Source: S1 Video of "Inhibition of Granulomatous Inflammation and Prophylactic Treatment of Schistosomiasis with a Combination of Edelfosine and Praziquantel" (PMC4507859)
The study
The authors test edelfosine on schistosomula (the young larval stage that follows skin penetration by cercariae) of the blood fluke Schistosoma mansoni in culture, and give edelfosine, praziquantel or both to mice around the time of infection, then measure parasites, eggs, liver granulomas and immune responses.

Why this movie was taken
It shows the starting material for the culture tests, before any drug. Cercariae (LE strain) shed from snails were passed repeatedly between two syringes through a double-ended 22-gauge needle to remove their tails; the bodies were separated from tails on a 60% Percoll gradient, washed, and kept in modified Basch's medium at 37°C in 5% CO2 for 24 h. No drug is described for this culture. It is a single greyscale light microscopy view with no fluorescent marker; the elongated bodies are schistosomula. The file opens with a text title card. Frame interval, playback speed and scale are not given, and no clock or scale bar is visible in the frames supplied.

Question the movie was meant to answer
What do schistosomula prepared this way look like after 24 h in culture, and what, if anything, do they do?

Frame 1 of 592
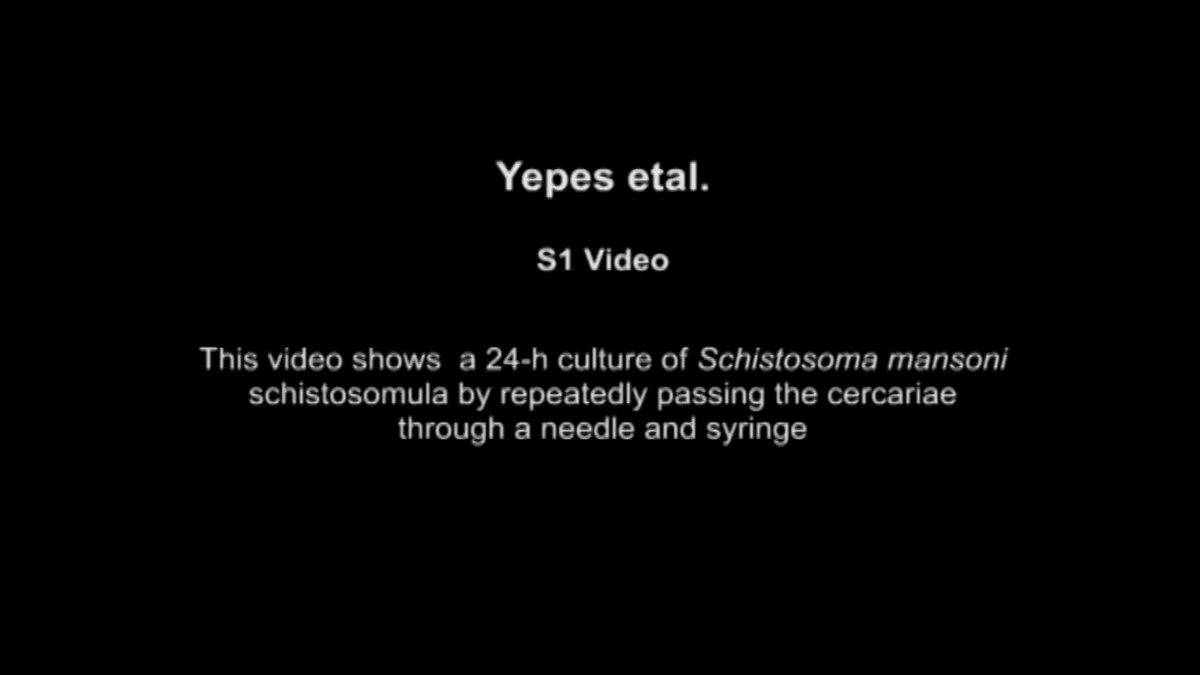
Schistosomula of *Schistosoma mansoni* are cercariae remaking themselves into parasites. In a natural infection, the free-swimming cercaria penetrates skin, drops its tail, empties its penetration glands and sheds its carbohydrate-rich glycocalyx. Over the next hours, membranous vesicles made in cell bodies beneath the tegument, a syncytium covering the whole worm, replace its single outer membrane with a double bilayer, which helps it withstand serum and host immunity. Circular and longitudinal muscles under the tegument, driven by a simple nervous system, lengthen and shorten the body, while an oral and a ventral sucker can grip.

Here needle shear stood in for skin, removing the tails mechanically, and 24 h at 37°C in rich medium supplied warmth, salts and nutrients. In other work, bodies prepared this way transform much as skin-passed larvae do, though usually without contact with skin signals. The movie asks whether these untreated bodies are intact and contracting, the baseline against which any loss of movement or tegument damage under edelfosine would be judged.

No worm is visible yet: the opening card only identifies a 24-h culture of needle-transformed schistosomula, so their viability, shape and motility remain to be shown.

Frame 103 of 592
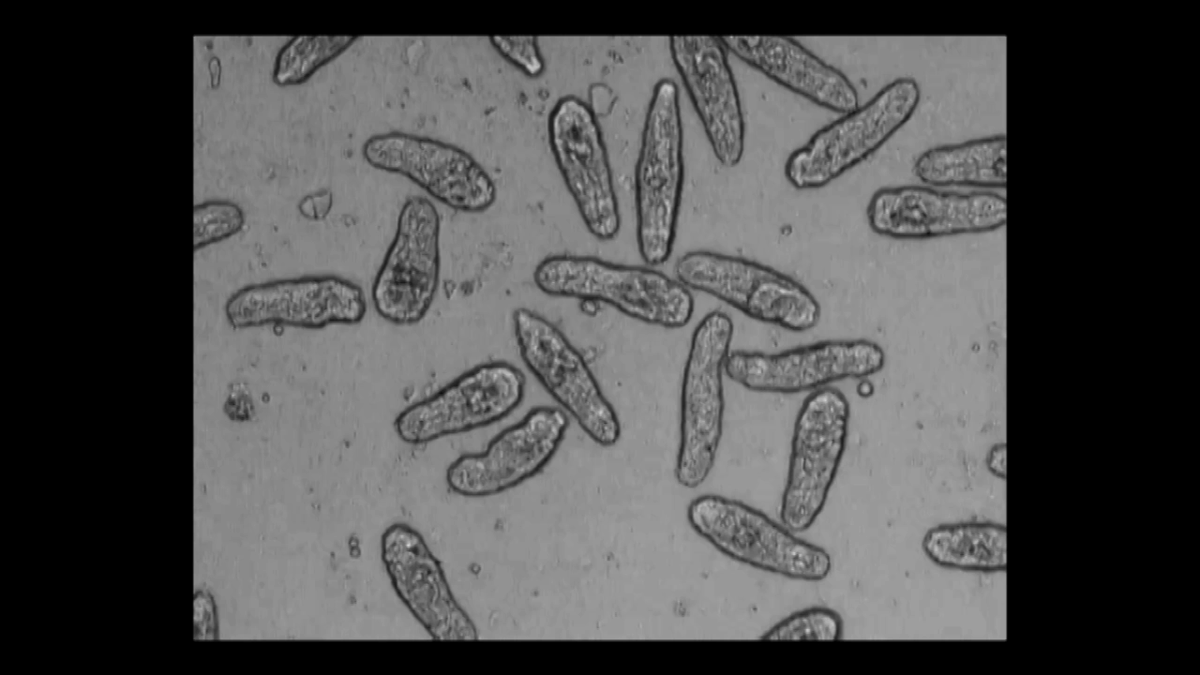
The schistosomula have come through shearing and a day in culture as whole, tailless bodies. Some 27 lie wholly or partly in view, each with a continuous, mostly smooth margin and a light, finely granular interior. In the paper's second movie, a heat-killed larva is dark and coarsely granular with its surface lifted away, and a larva given edelfosine is covered in blebs; most bodies here look nothing like that. This fits an intact tegument still controlling water and ions, though its new double membrane cannot be resolved.

The larvae differ in shape: some are slender and tapered, others stubby, bent, club-shaped or notched along one side. Soft worms keep nearly constant volume, so circular muscle squeezing the body probably makes the slender forms, and longitudinal muscle shortening it the stout ones. The variety suggests each worm was caught at a different point in its own contraction, but fixed differences in shape would look the same. As this is the first view of them, motility is still untested. Darker internal patches may be gut primordium or remaining gland material.

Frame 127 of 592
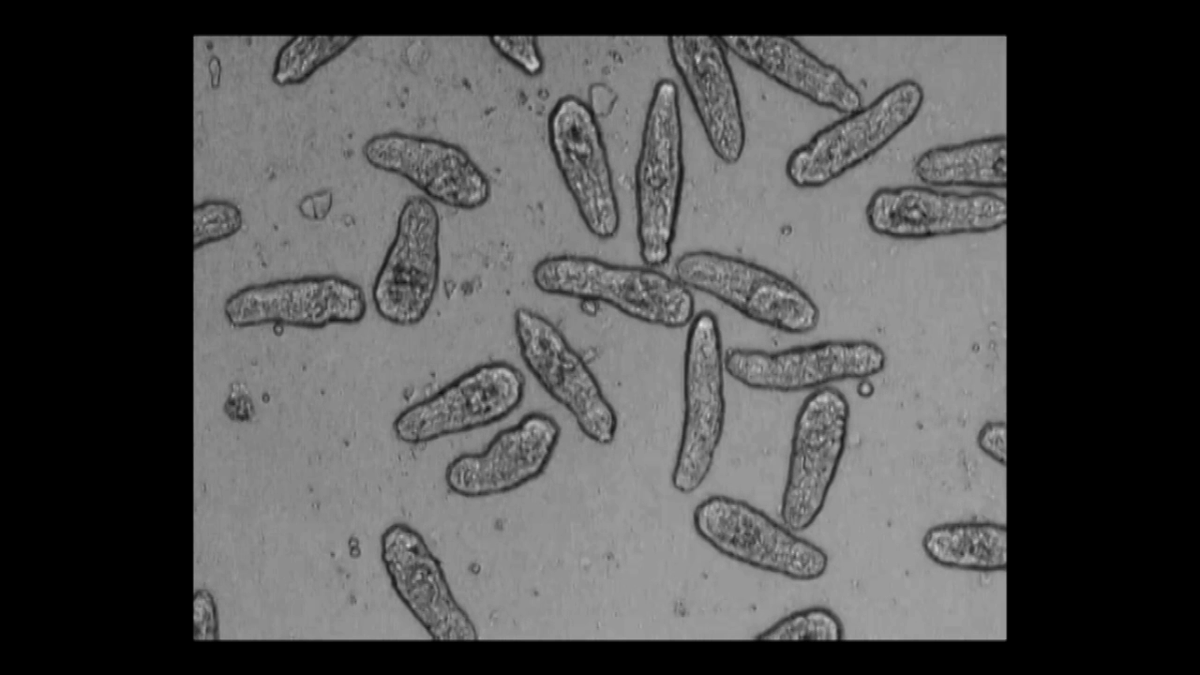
The schistosomula are alive and contracting. Several bodies reshape while debris around them stays put, so drift cannot explain it, and at least part of the variety in shape noted earlier comes from muscle activity.

The clearest case is the long central larva. It changes little at first, then swings one end away from its neighbour and draws it from a blunt bend into a narrow, straight taper. Circular muscle probably squeezed that end as longitudinal muscle on the bent side relaxed. Earlier, the spindle-shaped worm above it pinched one tip into a small knob. A pale band crosses its body just behind the knob, where the rear edge of the muscular head capsule would lie (PMC9062357), so this is probably its head end at work. Elsewhere, a notched worm bends more tightly, while another loses its notch and straightens.

Neighbours act out of step, and some barely change, which fits each nervous system driving its own body. Most worms keep their places, so they are flexing without much travel, perhaps because the smooth dish offers little grip.

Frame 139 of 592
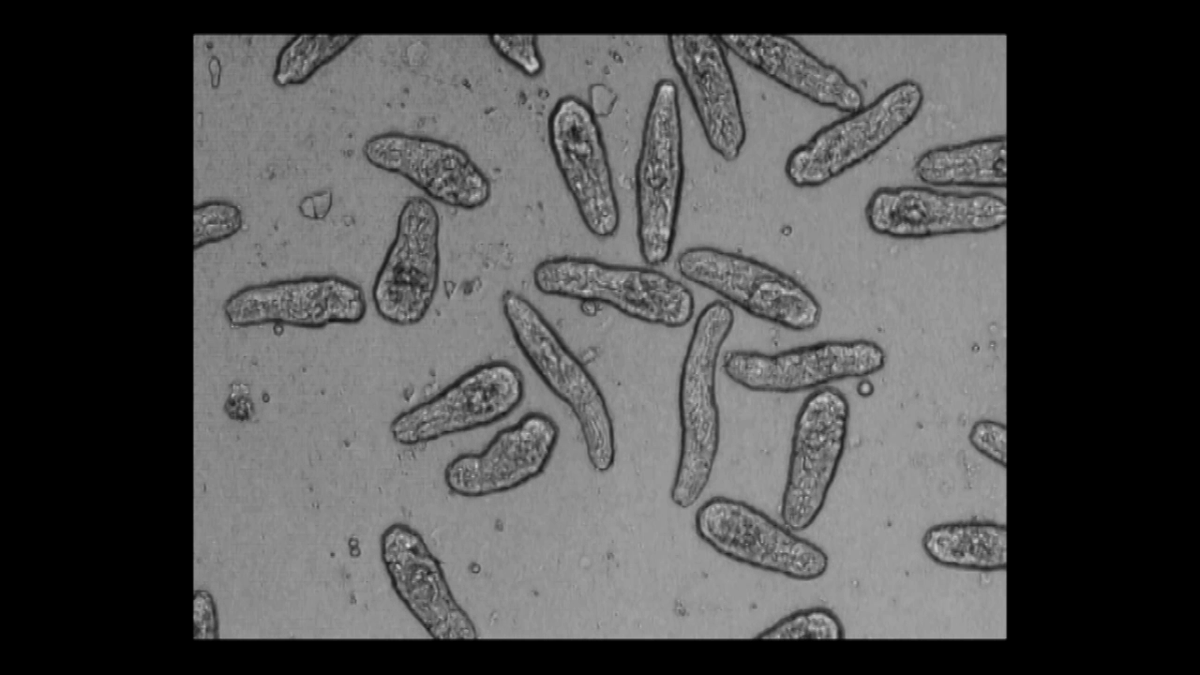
Two central schistosomula stretch and thin together, strong support for muscle working against a nearly constant body volume. The slender larva, until now a short spindle, lengthens by about 30% while its middle narrows, and both ends push outward, so this is elongation more than travel. Circular muscle probably squeezed along its length as longitudinal muscle relaxed; its coarse, dark interior becomes finer and streaked lengthwise, as if the soft contents were drawn out with the body.

The long larva beside it gains roughly half as much, but its tapered end becomes blunt and bends sideways toward a neighbour. That partly reverses its earlier straightening, so this muscle can switch between states, as in repeated probing. The spindle-shaped worm above loses its pinched knob, so that constriction was a reversible contraction and not damage.

Most others barely change. Each picture is held for twelve frames, so the pause before these shifts is not rest, and contraction speed cannot be judged.

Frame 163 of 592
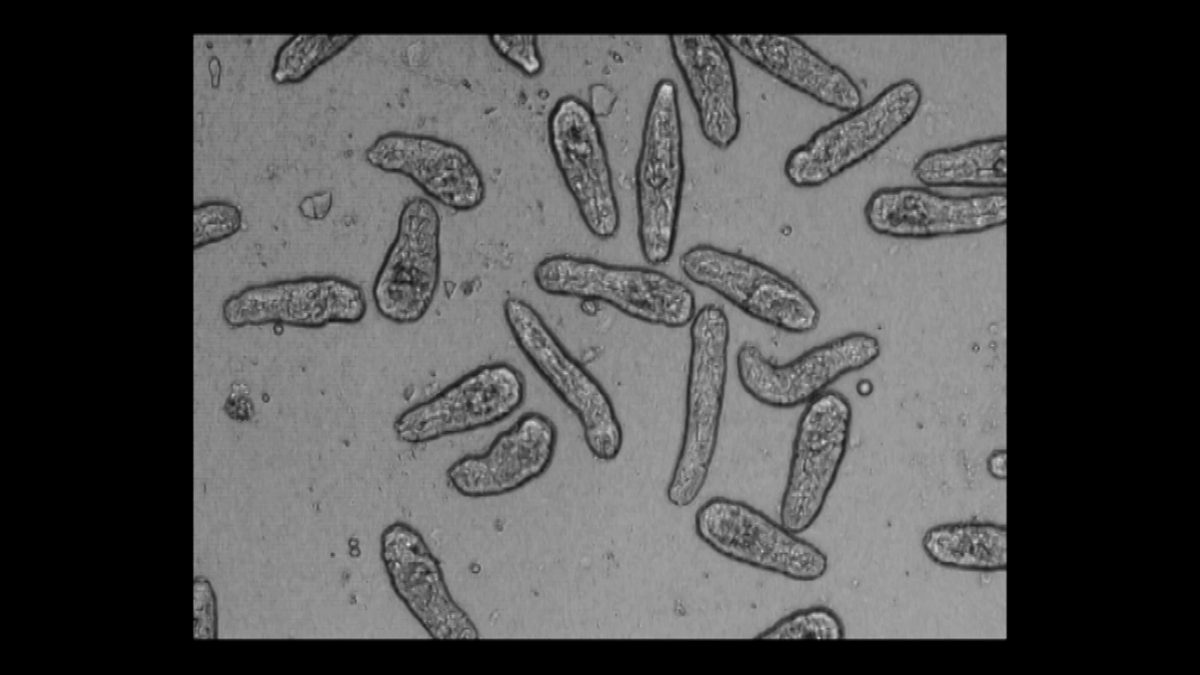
The schistosomula can bend sharply as well as stretch, so their longitudinal muscle can act on one side alone. The clearest case is the nearly straight larva right of centre: one end folds into a hook while the body keeps its length and width. Longitudinal muscle on the concave side probably shortened while the opposite side relaxed. Its convex side now lies close to the larva below, but touch need not have triggered the bend, since others flex without a comparable contact.

The slender larva straightens and rounds one end into a knob set off by a narrow neck, then smooths most of it away, another reversible local constriction and, by analogy with the spindle-shaped worm, probably its head end. A worm at the top edge thins and extends, then pulls back, short and blunt, which fits alternating circular and longitudinal muscle action.

Because each picture is held for twelve frames, the hook appears in a single jump, which says nothing about contraction speed.

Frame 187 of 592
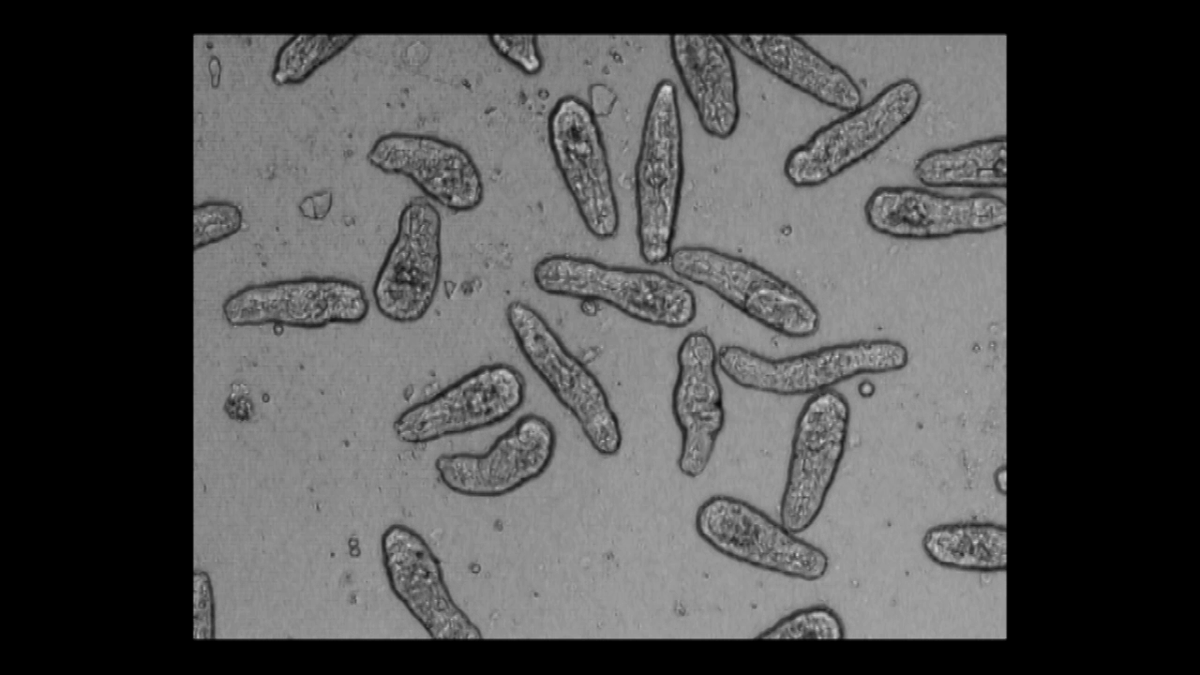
The schistosomula now show the shortening half of the movement cycle as clearly as the stretching half. The long central larva first thickens just behind its upper end while the rest stays thin, then pulls in both ends equally, loses nearly a third of its length and swells in the middle. Longitudinal contraction probably began near that end and spread along the body, forcing the nearly incompressible contents outward, while circular muscle kept the ends narrow. The dark crease on one flank is probably tegument buckling over the shortened wall, though the ventral sucker could look similar; one frame cannot exclude damage, so re-extension would be the test.

The hooked larva opens its bend, then lengthens by about a quarter and thins until almost straight, so the hook was a reversible one-sided contraction. Its upper neighbour also elongates, and the worm at the top edge shortens, then partly re-extends. The notched larva curls tighter, then pushes out a narrow tip. These opposite changes in nearby worms again argue for independent control of each body, with little net travel.

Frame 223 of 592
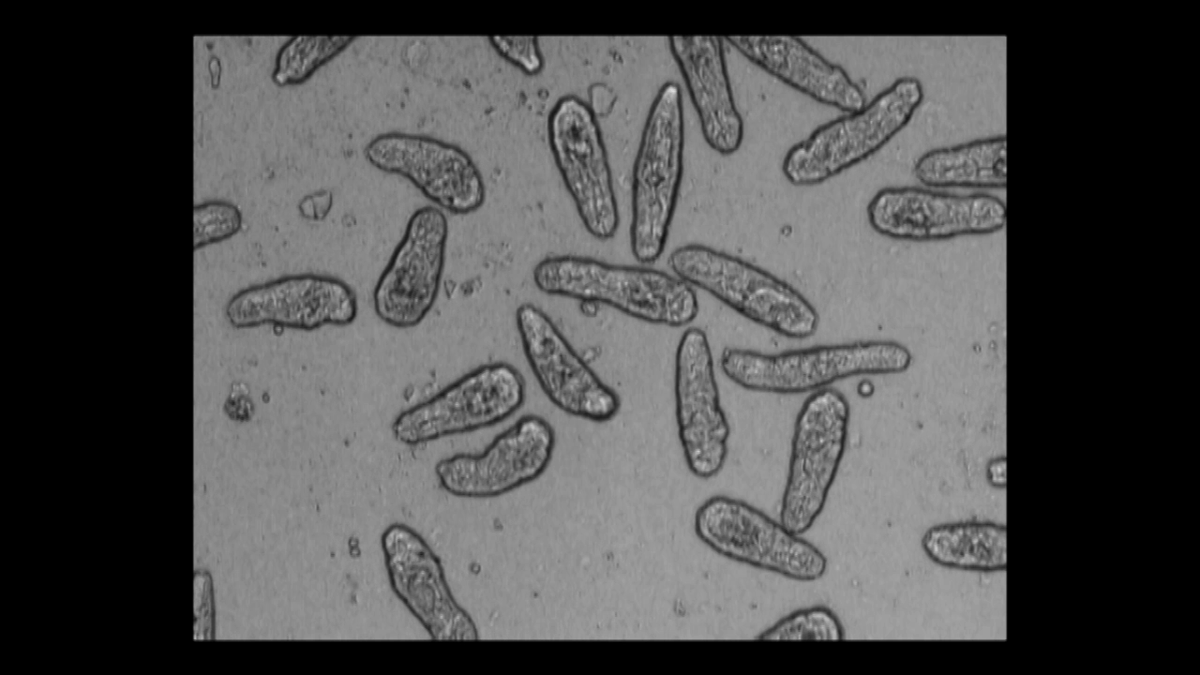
The long central larva starts to pass the re-extension test, so its creased flank is probably folded body wall and not lasting damage. It first draws in its narrow lower end, and the bulge shifts from mid-body to about three-quarters of the way down, as if longitudinal shortening had travelled along the body; it is then only about 60% as long as when stretched. Its upper end then tapers and the worm regains about a fifth of its shortened length, while the deep crease breaks into smaller wrinkles. Circular muscle probably squeezes it back out, with the tegument unfolding as it stretches. The crease keeps to one flank, so a ventral sucker rim there is not excluded.

The slender larva beside it does the opposite: it holds its stretched form, then shortens by about a fifth, thickens and bends one end sideways, while its interior looks darker and coarser. Such darkening can therefore come from packing the contents together, and in a single frame need not mean a dying worm.

The larva farthest to the left shortens and arches, while one at the top edge extends a narrowed end. The worms still alternate out of step.

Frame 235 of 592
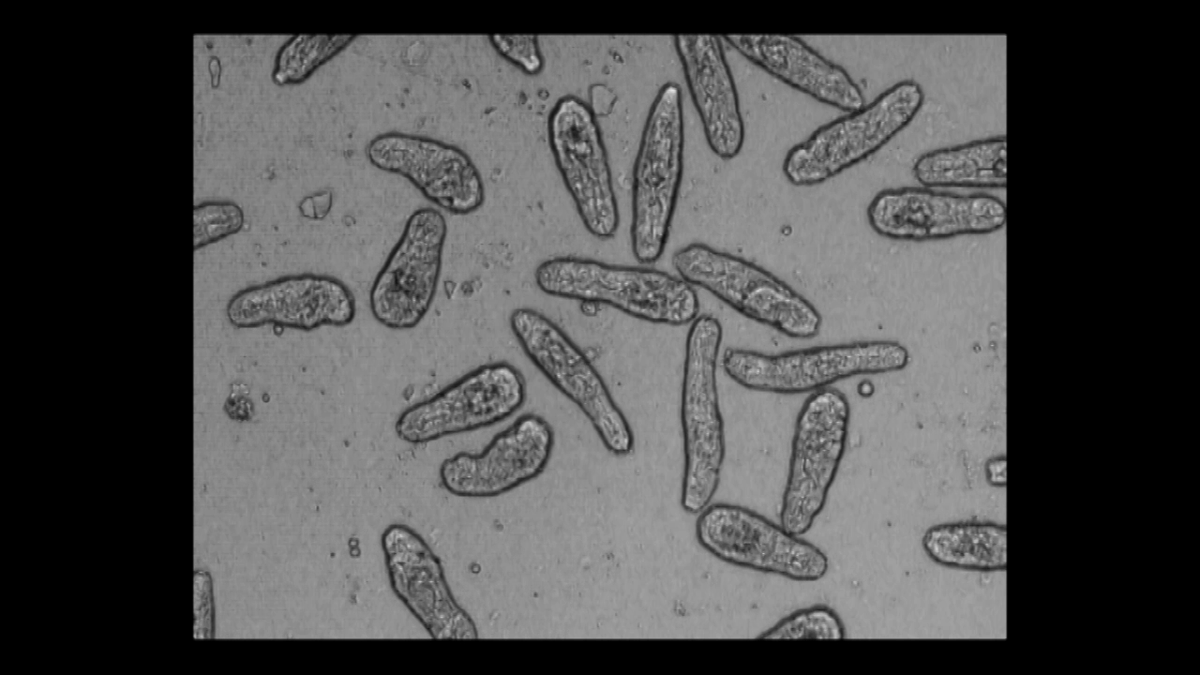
Two central schistosomula complete the return from short to long, so strong shortening is an ordinary, reversible phase of their movement. The long larva extends by about a third and narrows, and the wrinkles remaining on its flank smooth out, as expected if circular muscle squeezes the contents lengthwise while longitudinal muscle relaxes and the tegument unfolds. The slender larva beside it lengthens by nearly as much, mostly by pushing out its lower end, which goes from a thick bend to a narrow, straight tip. In other work, such cycles of elongation and contraction are what later carry schistosomula through lung capillaries (PMC7749135).

The slender worm's dark, coarse interior becomes finer and paler as it stretches, which supports packing of the contents over lasting damage. This is the second time the pair has lengthened between the same two pictures. They do not touch, so the match may be chance, but a disturbance reaching both, such as vibration, could also set them off.

One worm at the top edge smooths its knobbed end into a taper; most others change little.

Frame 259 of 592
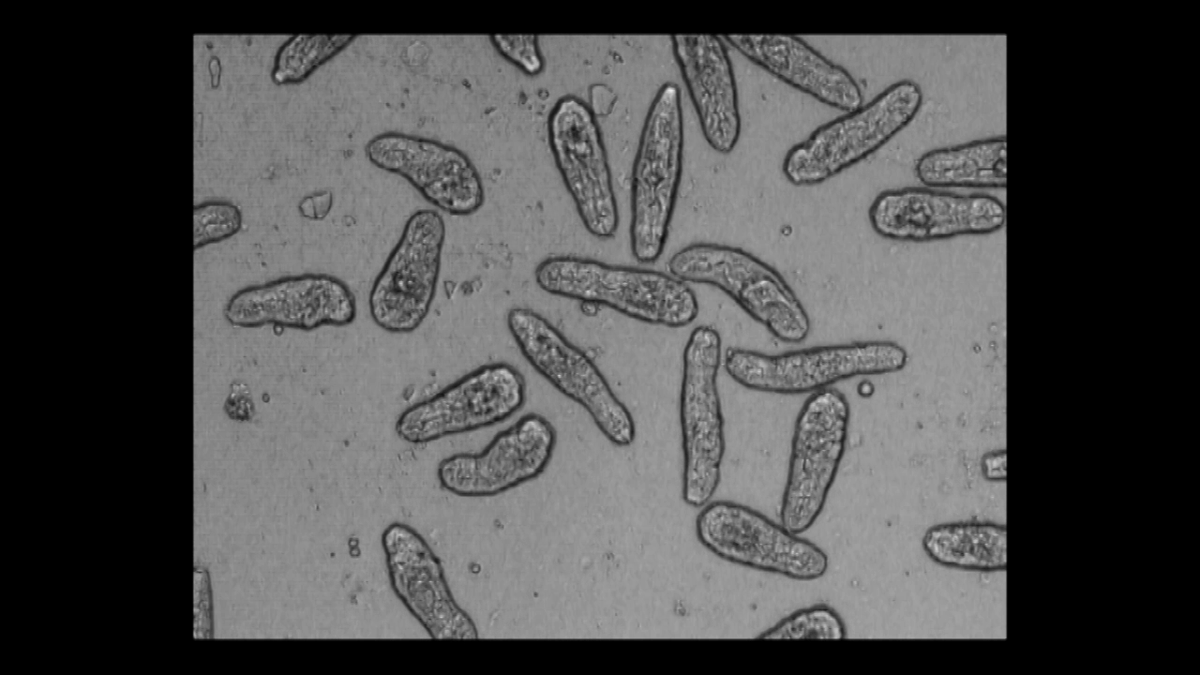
The long central larva begins to shorten again soon after stretching, so extension is a passing phase of its movement. It loses about a tenth of its length, drawing in both ends, and its upper end becomes broader and blunter. Longitudinal muscle is probably pulling against relaxing circular muscle. The slender larva hardly changes length; it thickens a little through the middle and bends its lower end, and its interior darkens only slightly, as expected if so small a shape change packs its contents little.

The larva just above and to the right of the long one holds its shape at first, then arches and narrows its upper half. Its midline length changes little, so longitudinal muscle on the concave side probably shortened while circular muscle squeezed that half. The curved line inside its lower half bends with the body; it could be a tegument fold or an internal structure. The club-shaped worm beside it barely moves, so the arch does not visibly provoke a response there.

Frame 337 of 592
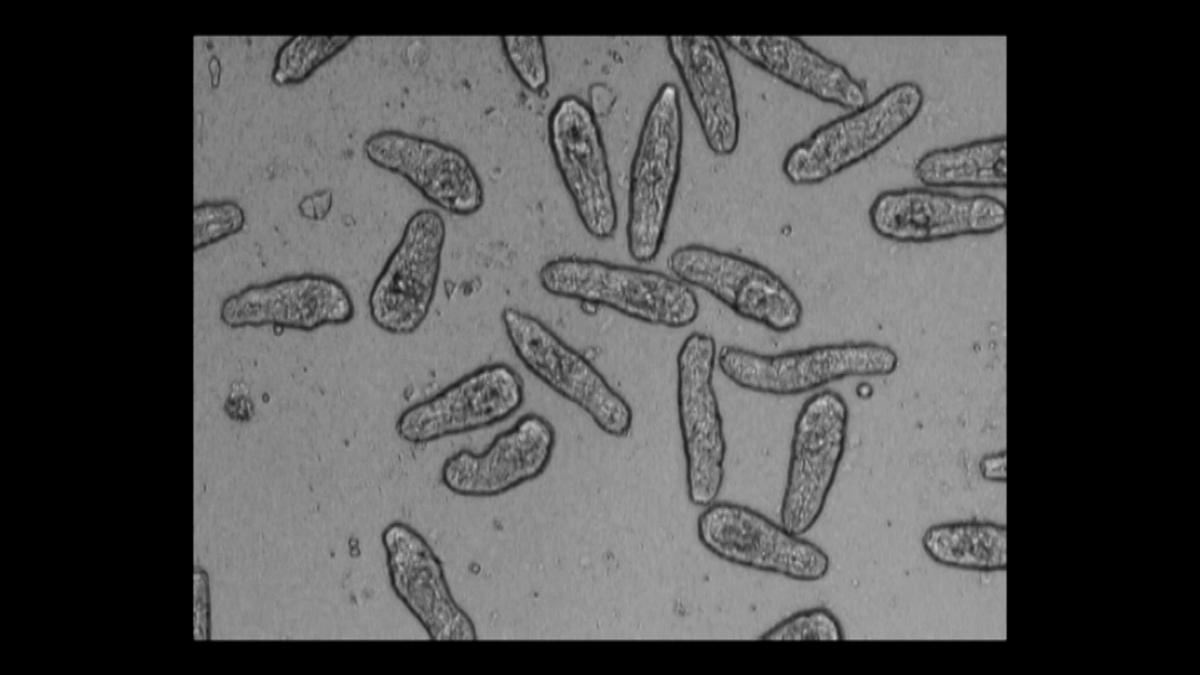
The schistosomula keep switching between one-sided bending and local squeezing. The previously hooked larva curves up the end nearer the long worm, then reopens into a shallow bend, so one flank's longitudinal muscle probably contracted and relaxed again. Its convex side presses close to the worm below, which barely changes, so this near-contact evokes no obvious response.

The arched larva above it straightens, shortens by roughly a tenth and broadens in its upper half, probably as longitudinal muscle pulls in while circular muscle there relaxes. Its internal line swings from nearly lengthwise to an arc across the body, favouring folded body wall over a fixed structure, though a displaced sucker or gut remains possible.

The slender larva sharpens its upper end to a point while its lower end becomes broader, as if circular muscle squeezed contents along the body. The notched worm extends a small tip, withdraws it, then deepens its notch, and one at the top edge lengthens into a taper. The long larva shortens only slightly, and most others stay nearly still, so activity remains uneven between worms.

